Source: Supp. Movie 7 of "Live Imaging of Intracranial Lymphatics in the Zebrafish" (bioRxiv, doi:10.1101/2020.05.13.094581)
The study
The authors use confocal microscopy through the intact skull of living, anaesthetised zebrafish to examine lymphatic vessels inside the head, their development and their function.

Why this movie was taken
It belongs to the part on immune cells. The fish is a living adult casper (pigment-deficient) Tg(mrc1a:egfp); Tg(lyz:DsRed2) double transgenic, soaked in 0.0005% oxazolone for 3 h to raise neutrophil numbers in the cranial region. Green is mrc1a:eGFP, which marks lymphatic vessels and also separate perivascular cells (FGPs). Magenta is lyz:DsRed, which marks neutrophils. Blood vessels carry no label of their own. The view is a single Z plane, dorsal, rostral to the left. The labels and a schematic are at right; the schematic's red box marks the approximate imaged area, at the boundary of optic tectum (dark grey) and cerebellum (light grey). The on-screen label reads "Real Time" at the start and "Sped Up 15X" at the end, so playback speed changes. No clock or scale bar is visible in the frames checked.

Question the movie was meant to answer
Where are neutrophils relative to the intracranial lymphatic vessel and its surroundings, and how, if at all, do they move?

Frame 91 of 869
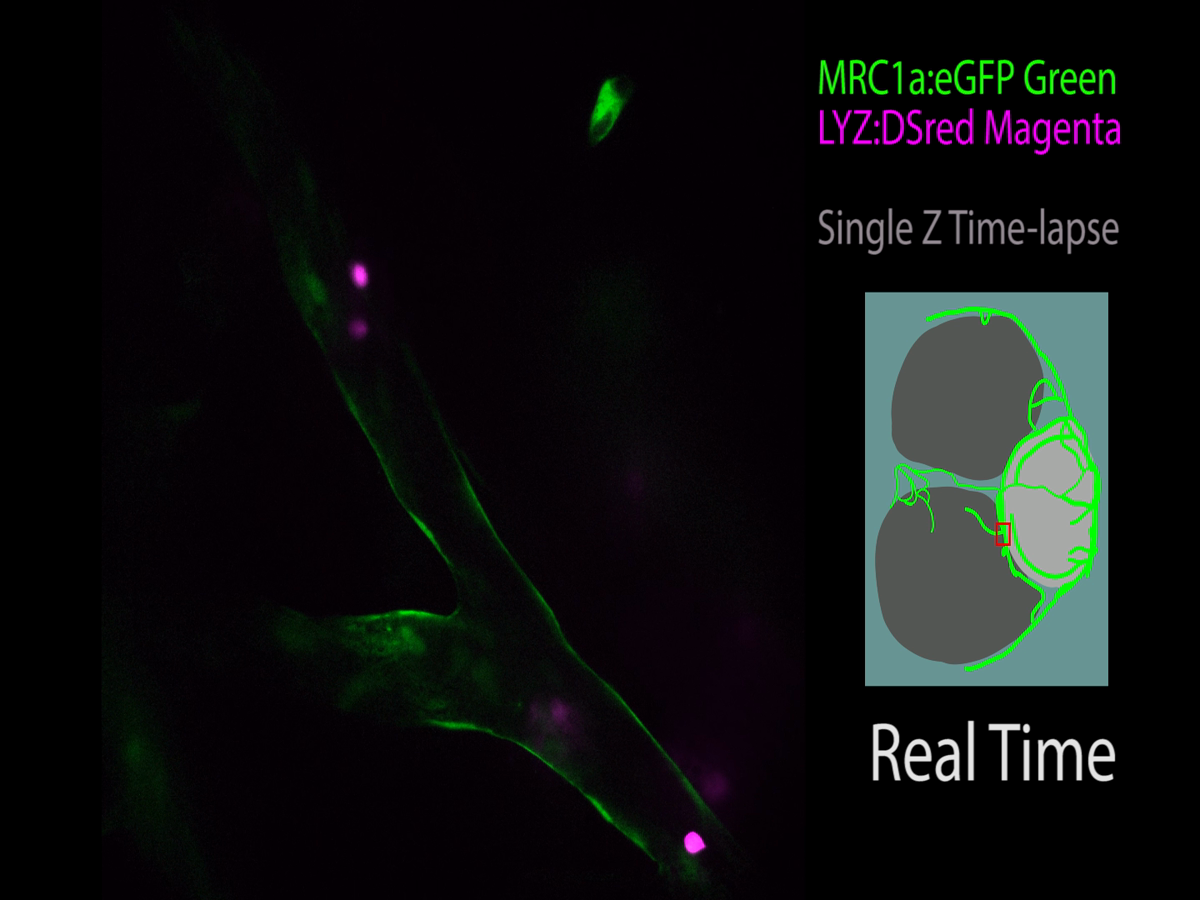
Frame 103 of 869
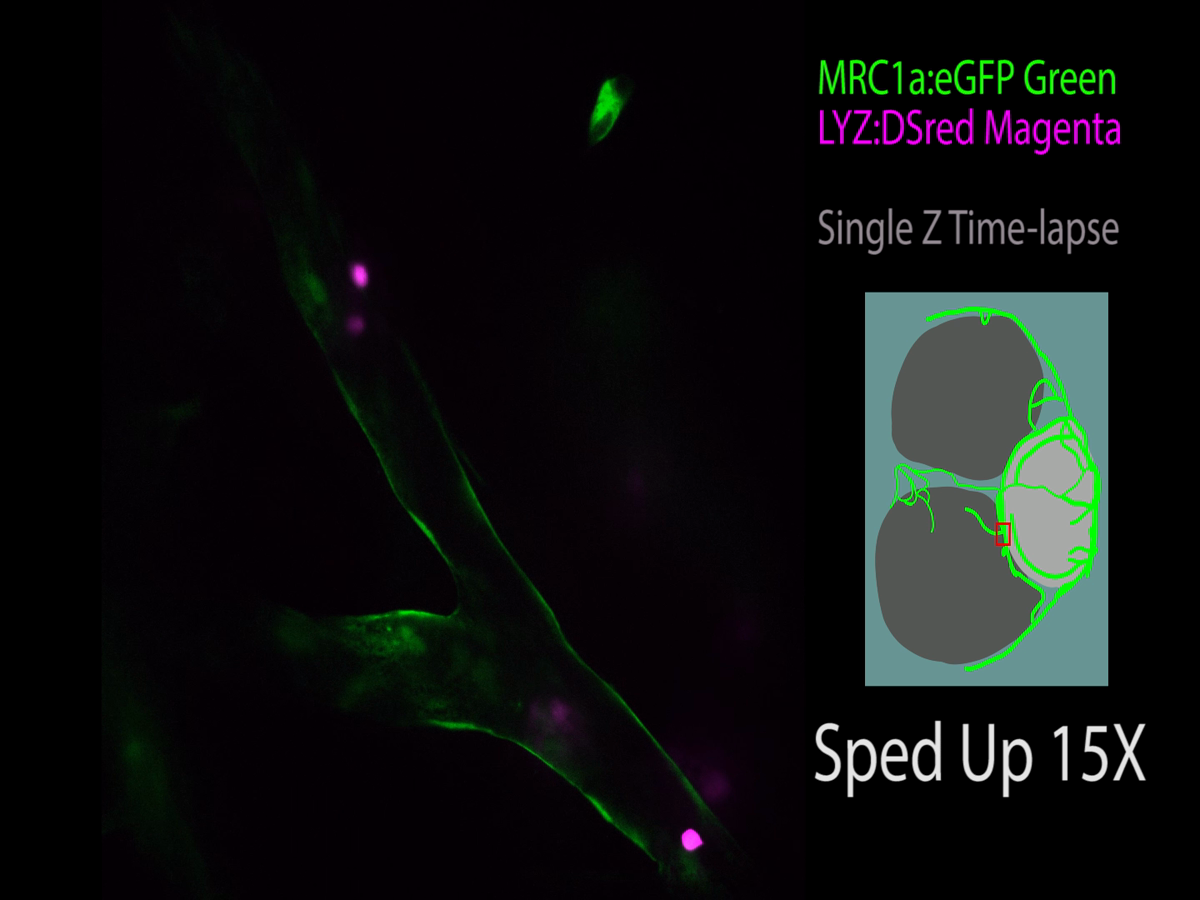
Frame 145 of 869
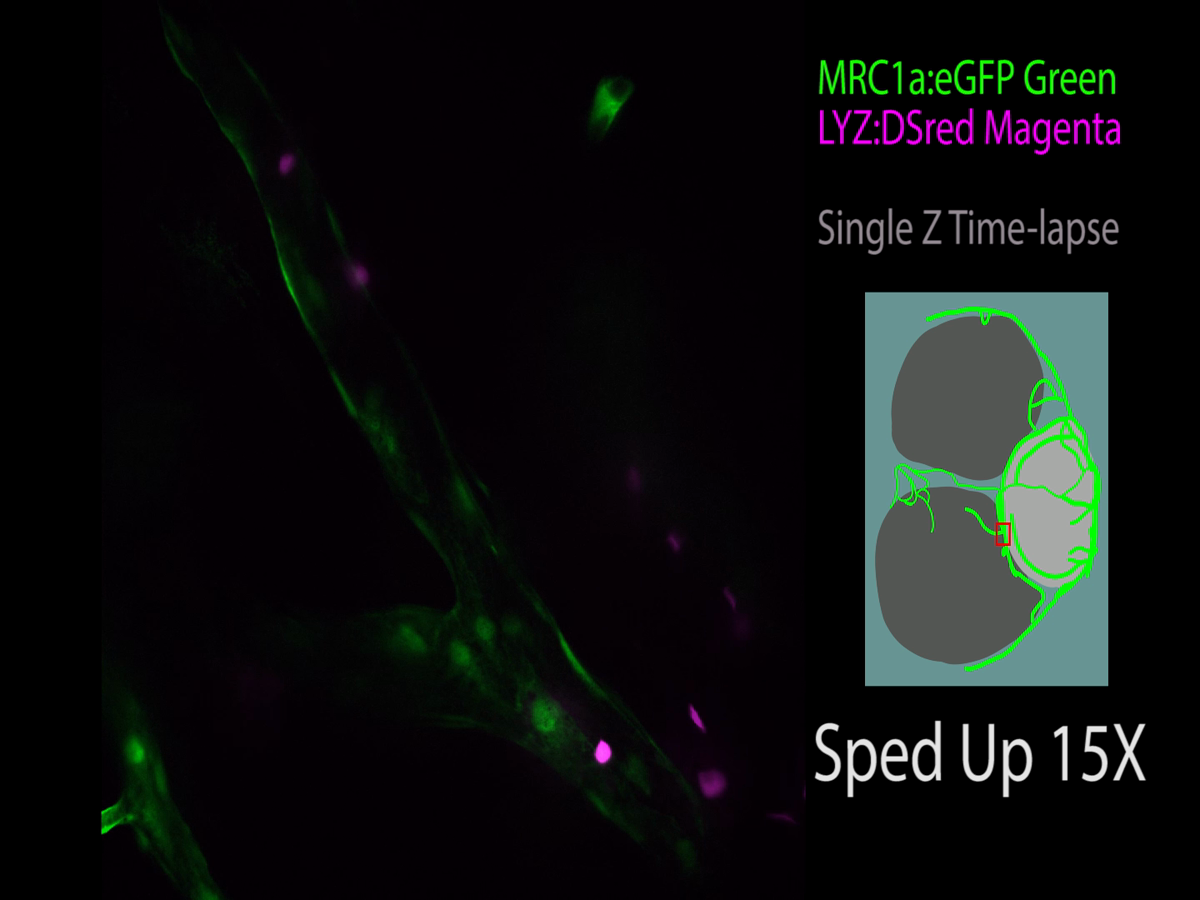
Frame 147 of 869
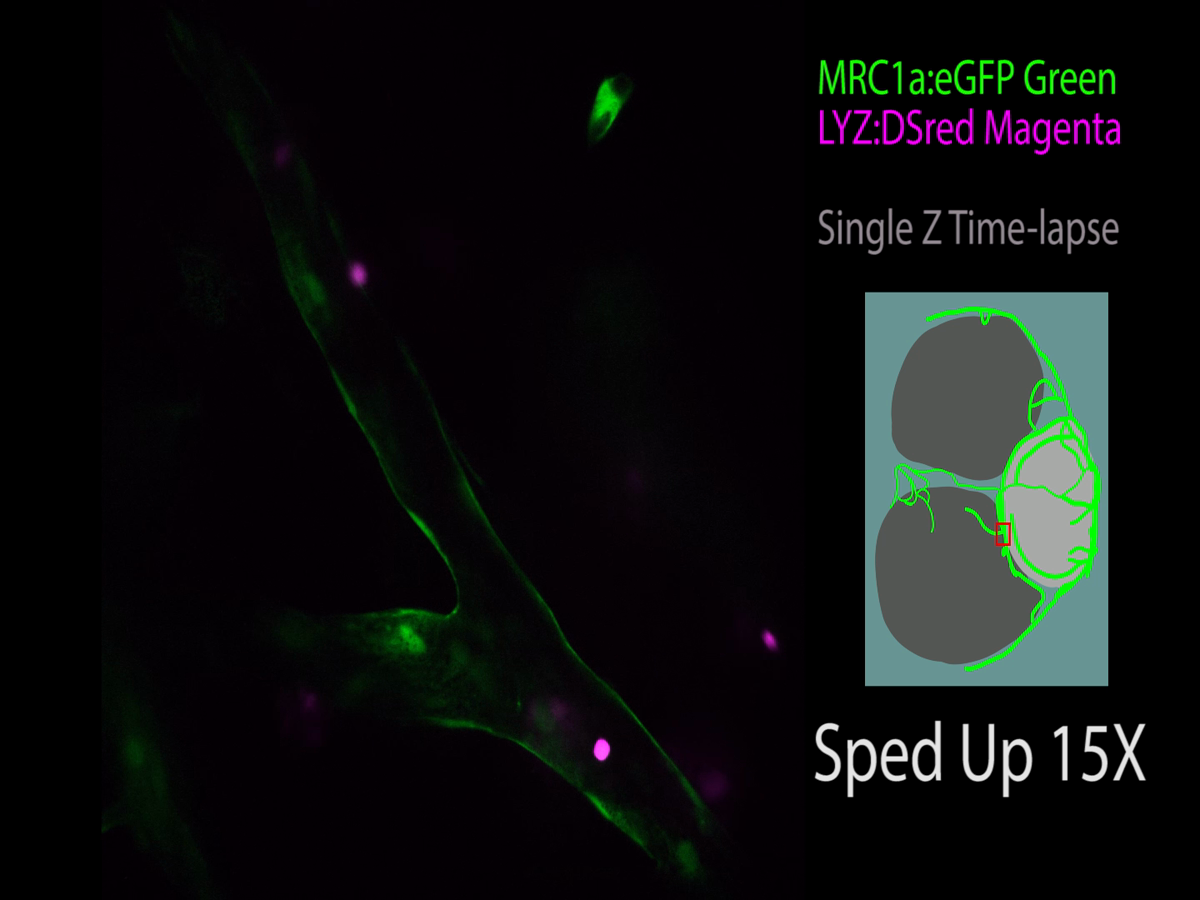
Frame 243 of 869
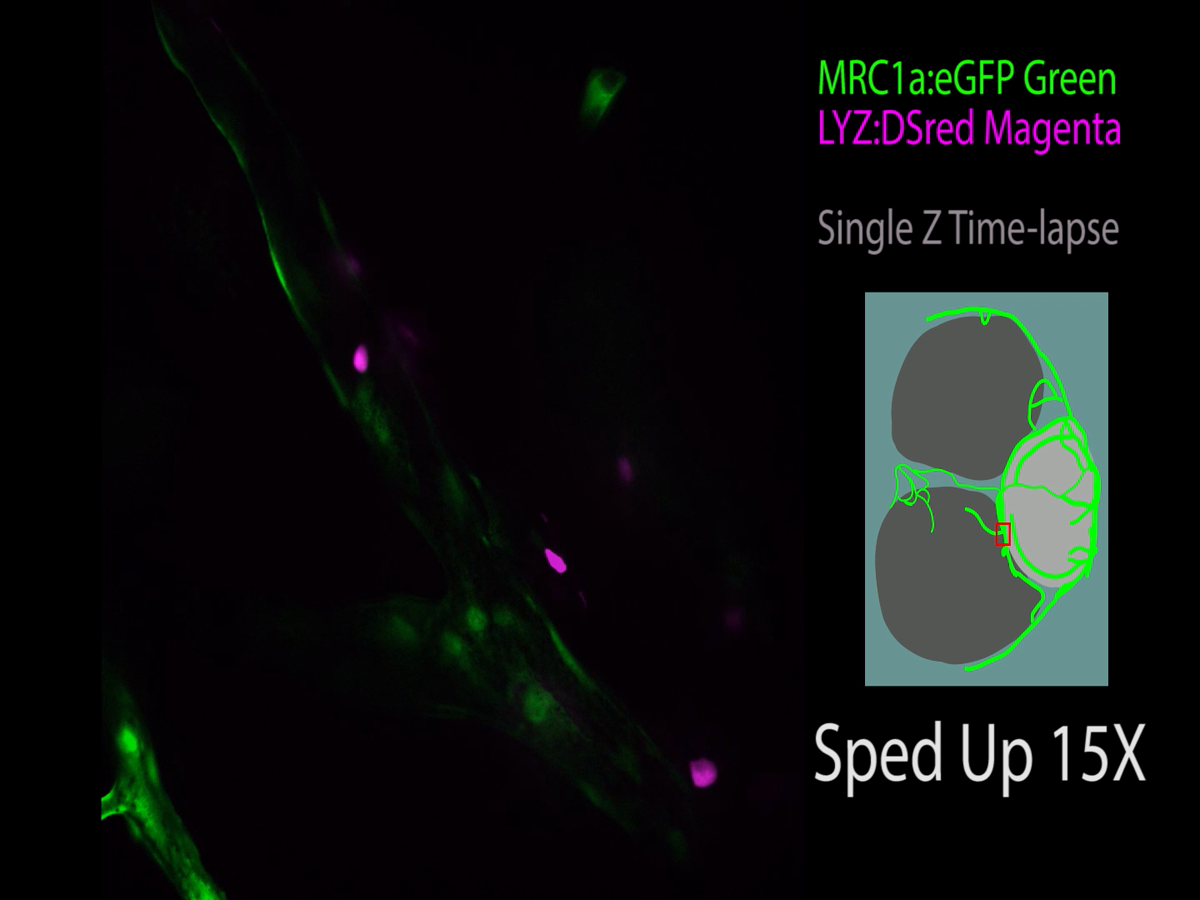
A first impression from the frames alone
Possible second path of fast neutrophils on the other side of the lymphatic. Faint lyz:DsRed spots below the side branch lie progressively farther caudal at 145, 147 and 149, and a sharper cell lies farther along roughly the same line at 174. The displacement over a few displayed frames is several cell diameters, much more than the lymphatic cells cover. The notes describe only one outer path, on the other flank. If real, unlabelled blood vessels may bracket the lymphatic or pass beneath its branch. It is uncertain whether these are one cell or several, and the earliest spots are out of focus.

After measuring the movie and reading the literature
Neutrophils pass along a lymphatic's other side
Two neutrophils, one after the other, followed nearly the same curved route just outside the lower wall of a skull lymphatic in one living zebrafish, faster than the cell inside it but slower than the main outer stream; a small unlabelled blood vessel is the likeliest reason, but this was not tested.

Whether this lane is a blood vessel was not tested: the fish has no blood-vessel label, and a kdrl reporter or angiography of this field would be needed. What is seen is narrower. Two of two in-focus transits in the first sequence follow the same curve along the lower flank of the lymphatic, opposite the busy outer stream.

One neutrophil enters out of focus below the side branch at frame 145, sharpens as it moves caudally, and reaches the lower end of the lymphatic at 159. A second repeats the route from 165 to 181, mostly within 7-18 pixels of the first. The cell noted at 174 is thus a follower, not the first cell again. Image drift was at most 1.5 pixels, and a control region gave no detections.

The cells move about 31 pixels per displayed frame. The neutrophil inside the lymphatic travels the other way at 2.25 in the same interval, though it later reaches 10.4, so lymphatic cells can come within threefold of this lane. The outer stream is faster still: hand-linked cells cover about 130-210 pixels per scan, against about 37 here. In approximate units, assuming 30 frames per second, the lane runs at 20 micrometres per second and the outer stream at 75-120. Lane cells are also less streaked.

No separate line of mrc1a signal lies on the lane in any of ten time blocks; green only fades smoothly away from the lymphatic. Speed, direction and missing lymphatic label favour a small blood vessel, at about 80 percent. Against it stand the tiny count, the lower speed, and no transit in the second sequence, where the detector found 387 outer-stream objects. A third, blurred spot crossed the region in the opposite direction at another focus, frames 273-299; one cell cannot establish another channel.

Such a vessel would be ordinary anatomy. In other fish from this paper, blood vessels run beside lymphatics and cross at a side branch (Fig. 3F-G, Movie 3), and others run within the skull (Supp. Fig. 2). The text already contrasts slow lymphatic neutrophils with very rapid ones in "nearby blood vessels". It does not mention this lane, and Figure 7B-D, cropped from the other sequence, does not show it. Related work measures neutrophil speed in zebrafish dural sinuses. The published version could not be opened.

The observation is confirmed and corrected to two cells. "Fast" needs qualifying, a second vessel is likely but unproven, and the surprise is small.

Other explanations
1. mrc1a-negative or out-of-plane lymphatic, or perilymphatic/CSF space. For: slower than the outer stream; no blood label; the in-lymphatic cell itself later reaches 10.4 px/frame, only 3x slower. Against: opposite direction and 14x faster than the lymphatic cell at the same moment; no GFP line on the lane in any imaged plane. About 11%.
2. Side branch of the main outer blood vessel passing beneath the lymphatic. For: same caudal direction; such a crossing exists in Fig 3F-G. Against: no cell was seen crossing over. A version of the best explanation, not separable from it and included in its 80%.
3. Vessel in skull bone or skin rather than the meninges. For: depth is unmeasured, the start is out of focus, and vessels run within the skull (Supp Fig 2). Against: the caudal end is sharp in the lymphatic's own plane. About 6%.
4. Crawling neutrophils. Against: speed. Under 1%.
5. Drift, compression ghost or unrelated spots. Against: drift at most 1.5 px versus about 400 px of travel; two ordered, matching tracks; 0 control detections. About 2%.

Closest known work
Nearest: the source preprint 10.1101/2020.05.13.094581 (opened), same movie, which already says neutrophils move fast in nearby blood vessels. Left as new: only that two cells use a separate, slower lane on the opposite flank. Published version PMC7790877: tried, not in the open collection, so not checked.
PMC12642638 (opened, passages): same lyz:DsRed line in adult zebrafish; neutrophil speed in dural venous sinuses; not beside a lymphatic.
PMC12047863 (opened, passages): zebrafish dura holds blood and lymphatic vessels; same anatomy, no flow comparison.
PMC6834776 (opened, passages): mouse dural lymphatics run alone or alongside small arterioles; fixed tissue.
PMC3197633 (opened, passages): cells inside mouse corneal lymphatics reach 224 um/min (3.7 um/s), like the in-lymphatic cell here and below this lane.

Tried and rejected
One cell from 145 to 174: rejected, two cells. Two cells at 157: more likely a cross-fade doublet, spacing equals one scan step. Speed like the main stream: rejected. My earlier '7-13x faster than the lymphatic cell': narrowed to 14x in the same interval and about 3x at that cell's fastest. Path hidden inside a GFP lymphatic: no GFP peak. Drift: at most 1.5 px. Weak single blips at 105 and 115 not counted. Detections near (137,706) at 283-299 are edge signal of another lymphatic. Outer cells were not linked in the 15x part, where they are aliased.

